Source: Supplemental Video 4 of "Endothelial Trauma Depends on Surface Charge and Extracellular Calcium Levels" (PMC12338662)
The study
The authors expose endothelial cells to histones, proteins released into the blood in trauma and sepsis, and test how calcium entry, extracellular calcium and membrane surface charge bear on the response. Ionomycin, which raises intracellular calcium, is the comparison treatment.

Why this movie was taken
It is the histone recording, paired with an ionomycin recording. Cultured human endothelial cells (EA.hy926) are labelled with FM1-43, a dye that fluoresces when inserted in lipid bilayers; it marks the plasma membrane and normally does not cross it, so it also reports permeability. The methods give 50 µg/mL histones and live confocal imaging at 1 frame per second. There is one field, drawn as a tilted plane; colour appears to code dye intensity, from dark blue to yellow-white (no key). Playback is stated as 25x; the text mentions recordings of 40 and 60 min. No clock or scale bar is visible in the supplied frames. The calcium level and moment of histone addition are not stated for this movie.

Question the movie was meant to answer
What, if anything, happens to the cells' membranes, shape and dye distribution during histone exposure, and is it alike in all cells?

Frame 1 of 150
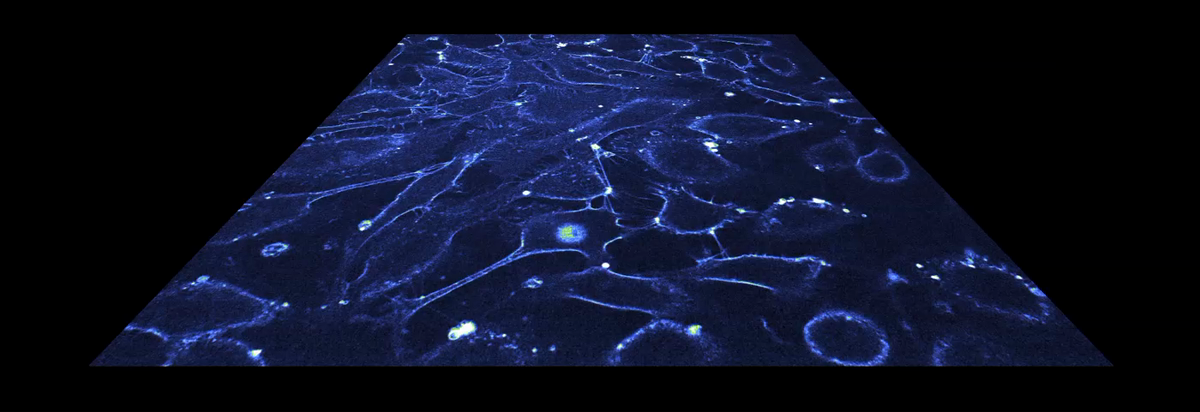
These EA.hy926 endothelial cells are holding FM1-43 out: the dye traces thin cell borders while most interiors stay dark, so their plasma membranes are largely intact barriers at this point. FM1-43 is amphiphilic and cationic, so it slips into the outer leaflet and fluoresces there but does not normally cross. It can enter by endocytosis, through a breach, or, in sensory neurons, through open cation channels [PMC1779769]; once inside it reaches the abundant internal membranes and shines far more strongly.

Endothelial cells normally spread flat and join into a sheet lining vessels, with calcium kept far lower inside than outside. Histones are strongly basic and bind negatively charged surfaces; in neutrophils, histone H4 permeabilises the membrane and lets calcium in [PMC7461478]. The experiment asks whether that happens here, and whether every cell responds alike.

The culture is already uneven. Many cells are spread and elongated, crowded together on one side of the field, and others are linked by slender processes, whereas a few have smooth, rounded outlines and sit more apart. Bright puncta and small rings at or between cells are probably vesicles, membrane fragments or debris, and one compact, brightly filled body may be a damaged cell or fragment. Because the time of histone addition is unknown, I cannot call this an untreated baseline.

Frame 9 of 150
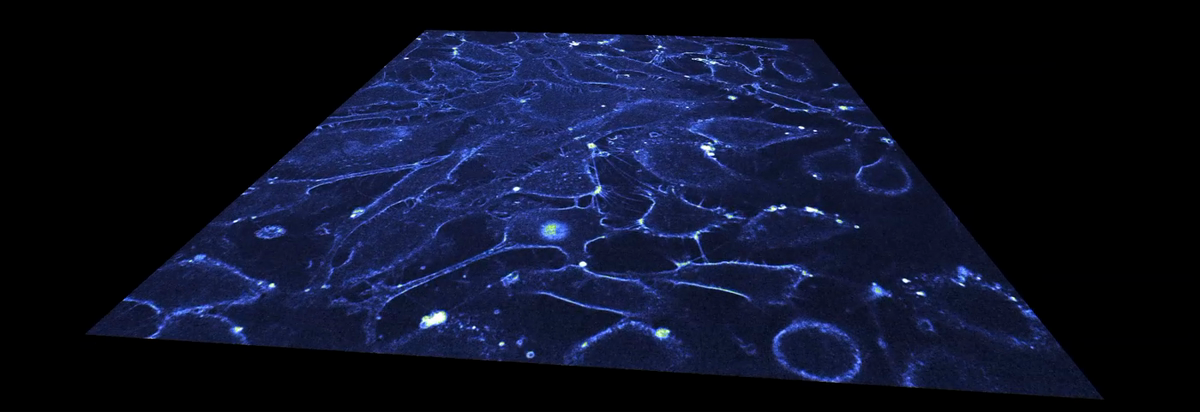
The endothelial cells are still keeping FM1-43 out, but the balance of dye between borders and flat cell bodies is shifting slightly. The thin borders begin to dim while a faint, even haze strengthens over spread cells. No cell gains a bright internal patch, swells, retracts or blebs. A haze over flat cells, with no rise inside the rounded ones, would fit the optical slice settling closer to a flat cell surface, or dye still equilibrating with that membrane; it does not look like a leak in particular cells. The skew of the whole sheet is the displayed plane being rotated, not migration.

Spread cells keep their contacts, and the slender processes linking neighbours remain in place. The smooth, rounded cells stay dark inside a thin rim of dye, so a rounded outline here does not mean a leaky membrane; the ring is probably an optical slice through a taller, less spread cell. The compact bright body neither spreads nor seeds brightening next door, which fits pre-existing damage or a fragment.

If histones are already present, binding alone has not yet produced a breach that this dye reveals. Small calcium leaks could still be occurring unseen, since FM1-43 does not report calcium. Equally, histones may not have been added yet.

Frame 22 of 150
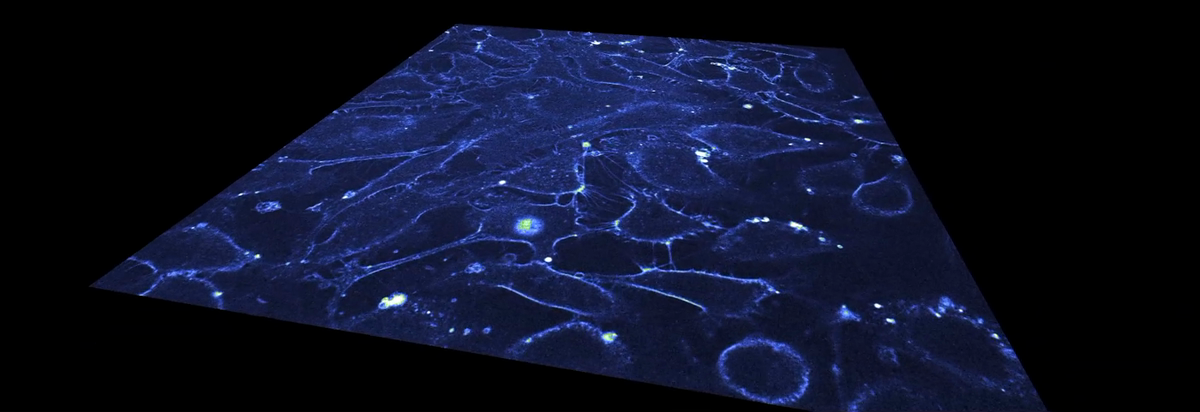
The endothelial cells are still holding their barrier and their shape. Interiors bounded by FM1-43-labelled membrane stay dark, and none shows a sustained local gain of dye. The borders keep dimming, in rounded and spread cells alike. A change shared by the whole field is more likely bleaching, focus drift or dye leaving the membrane than a response of individual cells. Histones competing with the cationic dye for the membrane surface would be one guess, if they are present. Faint speckle over some spread cells does not build up, so it is probably membrane grazed by the optical slice, or endosomes, rather than dye flooding in.

The fine strands fanning between neighbouring cells persist but grow fainter with the borders. They are probably retraction fibres or adhesive tethers, and a contracting cell would be expected to stretch or snap them, so their unchanged layout argues against strong contraction here. The rounded cells keep their thin rims without blebbing.

If histones are present, any binding or calcium entry has not yet caused visible permeabilisation or shape change. A delay before damage and a pre-addition period remain indistinguishable.

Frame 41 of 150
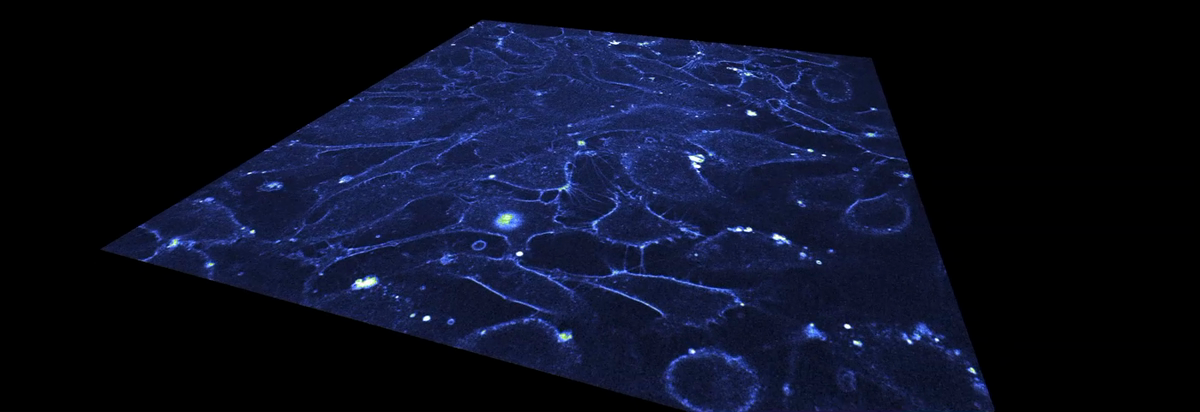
The endothelial cells are still excluding FM1-43 from their interiors, but membrane is now being rearranged locally. Where several cells meet at one edge of the culture, dye builds up into a bright, irregular patch that persists, while the cells on either side stay dark. The extra signal is therefore probably more membrane at the contact, such as folds, ruffles or clustered vesicles, rather than dye pouring into a cell. A breach just beginning there, or sticky debris landing on the contact, is also possible.

Near the middle of the field, a straight, taut border strung between two bright contact nodes thins and no longer reaches one of them. The cell may be letting go of that anchor and slackening, although the strand could also be dropping out of focus as borders across the field go on fading. A small hollow ring also appears beside the compact bright body and remains. It could be a membrane vesicle or bleb, but it may simply have drifted into the focal plane, since its release is not seen.

Other spread cells keep their outlines, and the rounded cells keep their rims and dark interiors. These isolated changes could be early histone effects or ordinary membrane traffic; they do not yet show permeabilisation.

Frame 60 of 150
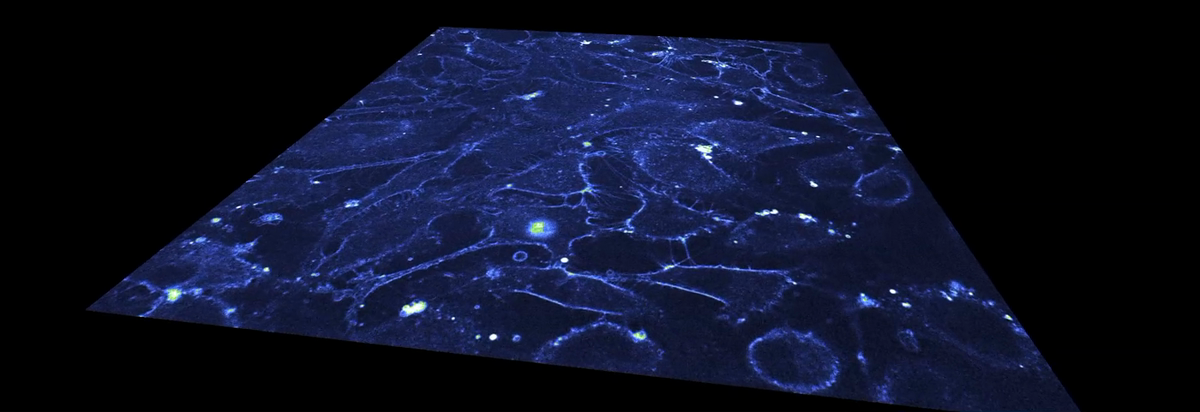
Separate parts of the culture are now gaining FM1-43 at about the same time. In the edge cell, the dye-rich knot where it meets its neighbours grows larger and brighter step by step. A granular signal also builds gradually over the whole cell body and leaves a dark oval, probably the nucleus, standing out. Signal throughout the body except the nucleus fits dye reaching cytoplasmic membranes, by leak or endocytosis, though membrane folds in the slice could add to it. Near the end, the cell's smooth margin abruptly shows a jagged, dye-labelled projection, probably a ruffle or a local pull.

Well inside the crowded sheet, a contact from which fine strands radiated becomes a compact bright patch, and a smaller one appears further back. These sites lie far from the edge cell and gain dye in the same interval, so the response is not simply spreading inward from the edge.

Calcium entry could drive such remodelling through actomyosin and membrane traffic, but calcium is not reported here. The rounded cells keep their rims without an obvious surge of internal dye, and most spread cells hold their shape. If histones are present, visible responses are local and scattered.

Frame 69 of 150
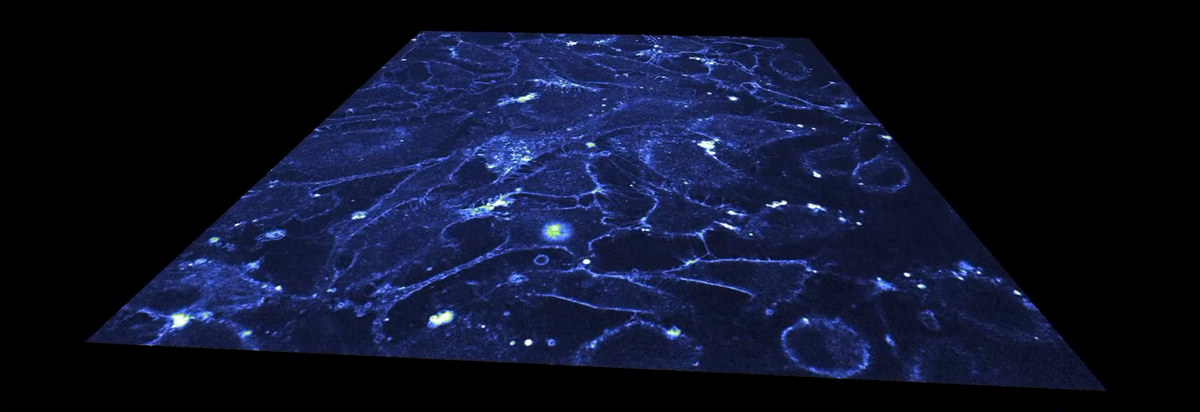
Membrane remodelling is now starting at several sites in the crowded sheet within a few frames. Near the compact bright body, a spread cell's margin throws up a feathery, dye-rich fringe that persists. Deeper in the sheet, beside the patch that had already formed there, a striated band lights up almost at once, and a coarse, bright patch then builds over a large cell body just beyond the fringe. The short parallel streaks suggest ruffles, folds or retraction fibres as edges pull in, probably driven by actomyosin. Local dye entry onto internal membranes could produce part of the patchy signal.

The edge cell's projection was not fleeting: it lasts but becomes more compact, with bright points along that margin, while the contact knot stays intense. The cell body keeps gaining granular dye around its dark oval. An unfilled nucleus does not argue against a leak, because FM1-43 shines in membranes and the inside of a nucleus offers little of it.

The large rounded cell shows faint speckle to one side of its dark area, at the limit of what can be seen. About a tenth of the field has now brightened. Uneven histone binding or calcium entry could explain this staggered response, but neither is measured here.

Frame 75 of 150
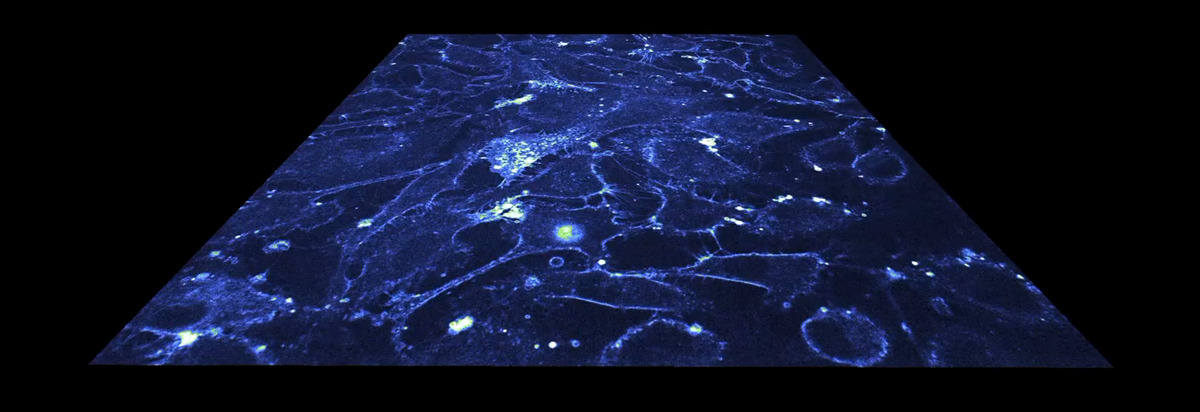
Two responding cells in the crowded sheet are diverging. In the larger one, the coarse patch of FM1-43 over the cell body becomes brighter and denser step by step, and weaker granular signal strengthens along the body away from it. Signal building over the body as well as at the margin makes dye reaching internal membranes more plausible than before, probably through a local leak or heavy endocytosis. Surface folding in the optical slice could still explain it, and neighbours across its borders do not brighten to match.

Beside the compact bright body, the other cell's feathery fringe gathers into a shorter, brighter clump with small dark gaps. This suggests that a ruffled or retracting edge is bunching up, probably pulled by actomyosin.

Deeper in the sheet, dye also extends from the striated band into the cell body behind it. The edge cell still gains granular signal slowly around its dark oval. The large rounded cell keeps its faint speckle to one side, with no surge. The response therefore progresses in many cells at different rates, with no sign of a sudden, general loss of barrier.

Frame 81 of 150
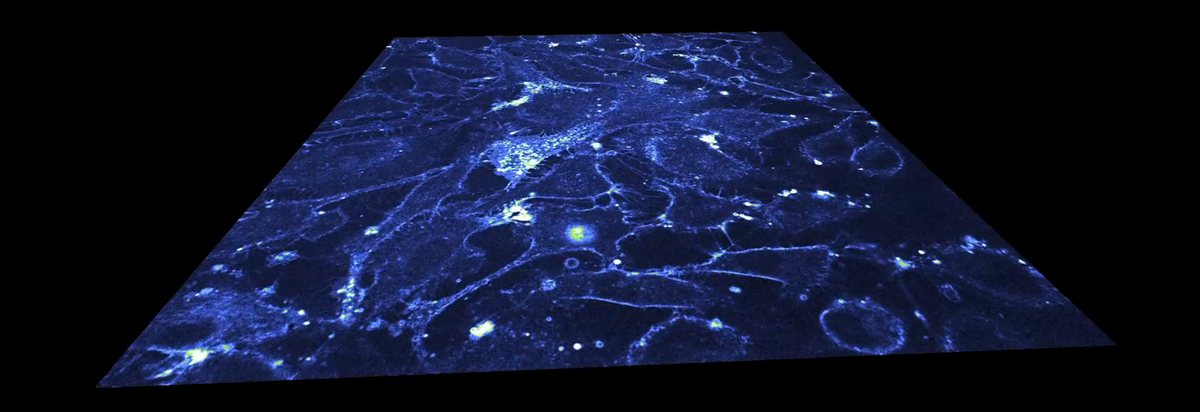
Another endothelial cell has joined the response. Along the near end of an elongated cell facing the edge cell, a faint margin becomes beaded within a few frames. FM1-43-rich puncta appear first near the tip, then multiply, brighten and extend up that border, while the dark area beside it stays dark. Bead-like clusters confined to a margin suggest small blebs, shed vesicles or bunched folds, perhaps as calcium entry loosens membrane from the cortex or triggers repair by vesicle release. A local breach staining membranes just inside is also possible.

The larger responding cell is now gaining dye from two directions. Coarse granular signal reaches further along its body from the original patch, while weaker signal rises separately near its opposite end. Fine spikes fringe its border, probably retraction fibres. A second starting point is easier to explain by another site of entry or folding than by diffusion from the first patch alone. Deeper in the sheet, a new compact patch also flares up at a border.

The edge cell keeps gaining signal slowly around its dark oval, and the rounded cell's speckle is still faint. Onset remains staggered, even between close neighbours.

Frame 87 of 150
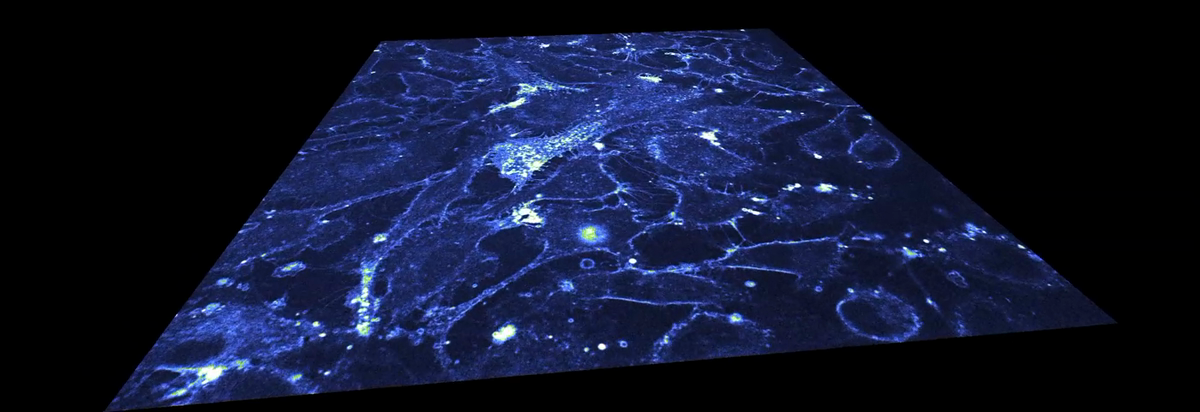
The elongated cell is still packing membrane into its responding margin. The separate FM1-43-rich beads brighten, become ladder-like and merge into a dense, nearly continuous strip. Both the tip and the upper stretch, beyond the first beads, gain signal, so the response lengthens as it intensifies. A fainter scalloped fringe remains beside it, and the dark area alongside does not fill. Free vesicle release now looks less likely as the main process, because the material stays on the margin. Bunched folds or crowded blebs on a tapering, contracting process fit better, though dye reaching membranes just inside a local breach could add to the signal.

The larger responding cell is still filling. Its bright granular zone moves further along the body, and the weaker signal at its opposite end also grows, leaving the middle the dimmest part. Continuing gain fits ongoing entry or uptake of dye rather than one brief event.

The edge cell's body keeps brightening around its dark oval. The large rounded cell keeps a dark, nucleus-like area with granular signal slowly building beside it. Responses still start at different times, but once begun they tend to build rather than fade.

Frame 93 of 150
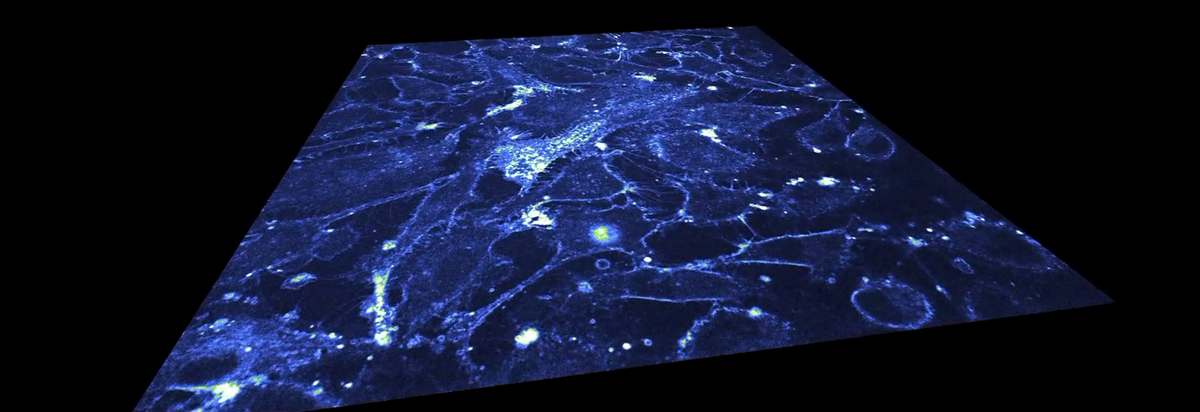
A new pair of sites is lighting up in the crowded sheet, beside the larger responding cell. A compact, FM1-43-rich patch flares at a border there, and just below it the corner of a broad spread cell begins to gain granular signal. The sharp patch probably marks folded or bunched membrane at a contact; the granules could be dye on internal membranes or the start of folding over that corner.

The larger responding cell goes on filling without a break. Granular dye thickens toward the middle of its body from both ends, so a leak or uptake is still active there; resealing has not visibly stopped it.

The elongated cell's strip fills in its remaining gaps along its length, while the dark area beside it still does not fill. Slow thickening in place fits membrane being gathered into folds or crowded blebs, probably as the process contracts.

The edge cell keeps gaining streaky body signal around its dark oval. A single bright point appears over its body late in the interval, perhaps an endocytic vesicle or small bleb. The large rounded cell's granular area is becoming plainer beside its dark area, though far weaker than in the responders.

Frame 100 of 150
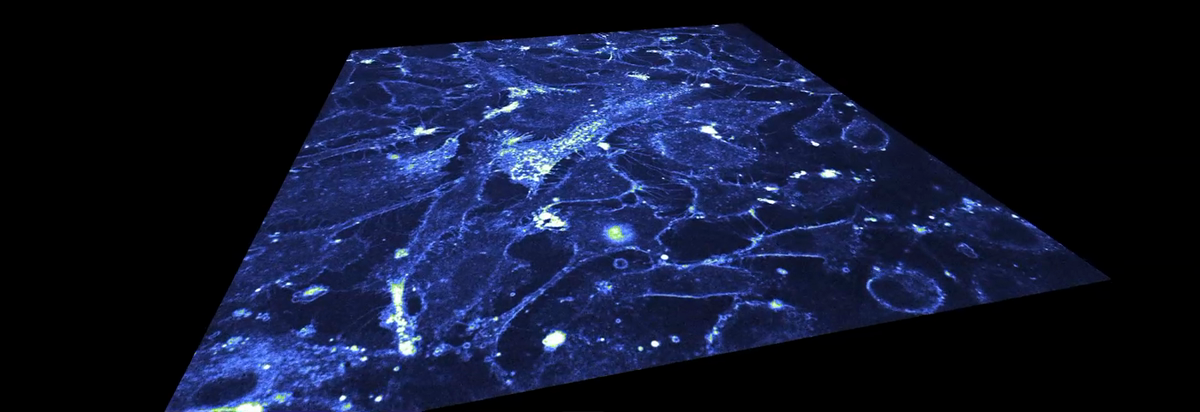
The newcomer beside the larger responding cell is now fully engaged. In the corner of this broad cell, on the side away from the rounded cells, faint speckle builds over several frames into a granular FM1-43 patch with a sharp, brighter border. The dye-rich patch on the nearby border persists and spreads along a slender neighbour. This resembles the larger cell's early pattern, so a similar process is probably starting later here: membrane bunching at a retracting edge, with dye possibly reaching internal membranes.

The larger cell continues its steady gain. Its flank facing the newcomer carries fine spikes that fan outward, probably retraction fibres, and its far half keeps brightening. Lasting dye gain over successive intervals makes rapid, complete resealing unlikely there.

A separate compact patch appears far back in the sheet, well away from this group. The elongated cell's strip holds without filling the dark area beside it, and the edge cell stays bright around its dark oval. The large rounded cell continues to gain faint granules beside a dark, nucleus-like area. Close neighbours responding in sequence could reflect local spread, but distant sites starting in the same interval favour partly independent delays.

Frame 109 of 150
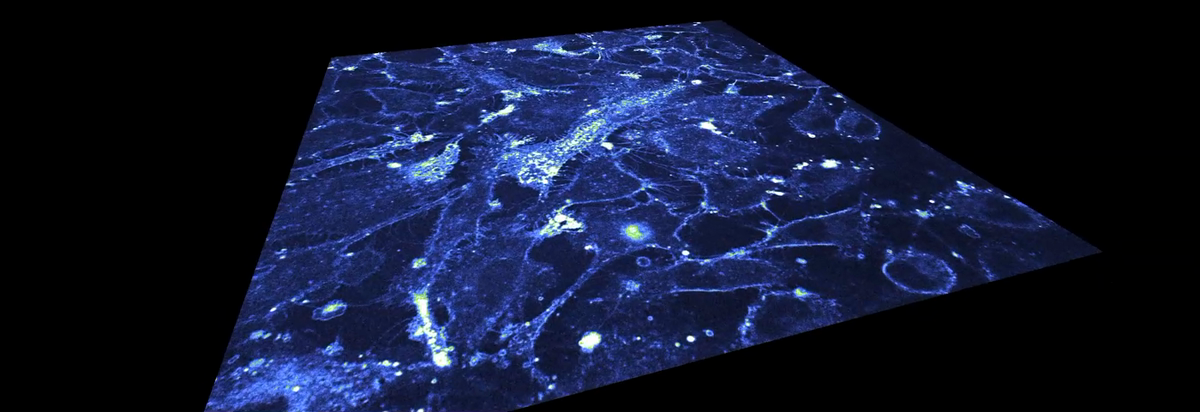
Several endothelial cells are intensifying together. The newcomer beside the larger responding cell gains FM1-43 over several frames, its granular patch becoming denser and more sharply bounded while the rest of that broad cell brightens little. The slender cell along its border also fills with beaded dye along its length. Far back in the sheet, another cell's margin brightens strongly and curves along a dark neighbour. Dye staining internal membranes near a local breach would explain such patches, as would membrane bunching where cells pull in. The shared sequence supports a common process with different start times, but does not show that one cell triggered another.

The larger cell is still filling: its far half brightens further, and a dye-poor oval, probably the nucleus, begins to stand out there. A labelled body around an unfilled nucleus makes dye on cytoplasmic membranes more likely than folding alone. At the end of the interval, puncta also appear on its other flank.

The elongated cell's strip stays confined to its margin. The large rounded cell gains more granular signal beside its dark, nucleus-like area, so it is no longer clearly excluding dye. The edge cell's dark oval has left the displayed area.

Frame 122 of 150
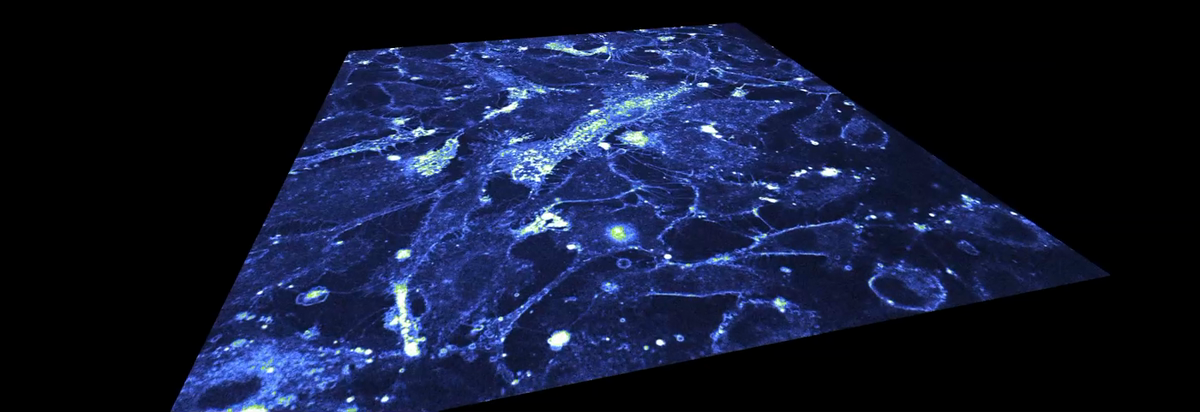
Another spread cell is now responding, beside the larger responding cell on the side facing the rounded cells. Faint FM1-43 puncta there become a compact, bright granular cluster that persists, while the rest of the cell stays faint. The build-up over a restricted area repeats the earlier pattern: dye probably reaches internal membranes near a local breach, or membrane bunches and is taken up there. Responders now flank the larger cell on both sides, which would fit local spread, but other sites lie far from it, so independent delays remain possible.

The larger cell also gains signal along its far half, around its nucleus-like oval, so its response is still advancing slowly. The edge cell's dark oval is back in view, unfilled within a brightly granular body, suggesting that dye stains cytoplasmic membranes or surface folds but spares the nucleus.

The large rounded cell shows the same layout more weakly. Granules thicken between its dark, nucleus-like area and one side of the rim, which looks uneven, perhaps from early membrane folding. A cell with a smooth outline is therefore also taking up dye, only more slowly. The barrier is still failing or remodelling patchily.

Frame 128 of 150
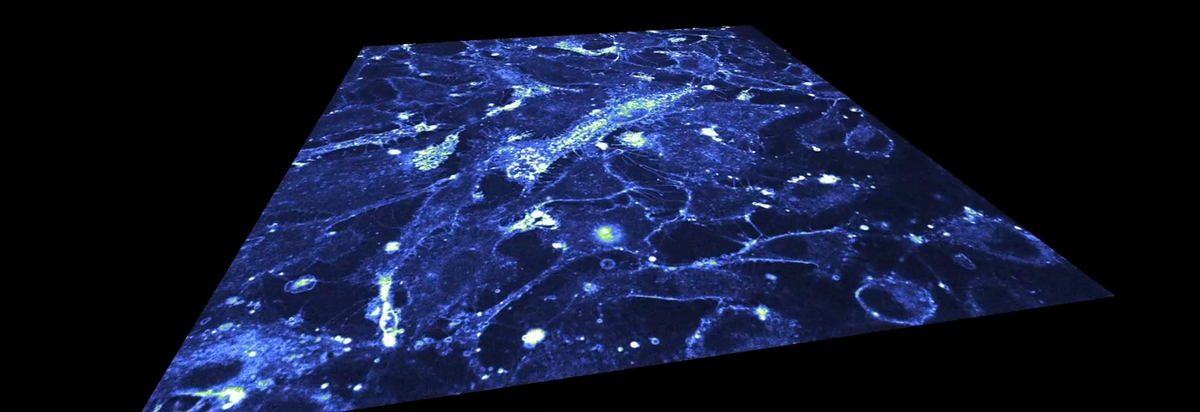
The elongated cell has abruptly changed how it holds the membrane packed into its margin. Its FM1-43-rich strip stays a dense, beaded band through most of the interval, then a hollow ring with a dark centre opens within it near the tip, between one frame and the next. A bleb fits best: membrane probably detaches from a weakened actin cortex and balloons under internal pressure, and its dark lumen would hold cytoplasm with little stained membrane. A swollen vesicle or a vacuole formed from folded membrane would look similar. The ring is seen only at the end, so its persistence is untested.

Elsewhere, fine bright streaks are just appearing beside the cell next to the larger responder, on its side away from that responder. This may be another margin starting to bunch or take up dye. The larger responding cell still gains slowly in its far half, while its flanking responders hold their granular signal.

The edge cell's nucleus-like oval stays unfilled. The large rounded cell goes on gaining granules beside its own dark, nucleus-like area, so slow dye uptake there accompanies the sudden rearrangement in the elongated cell.

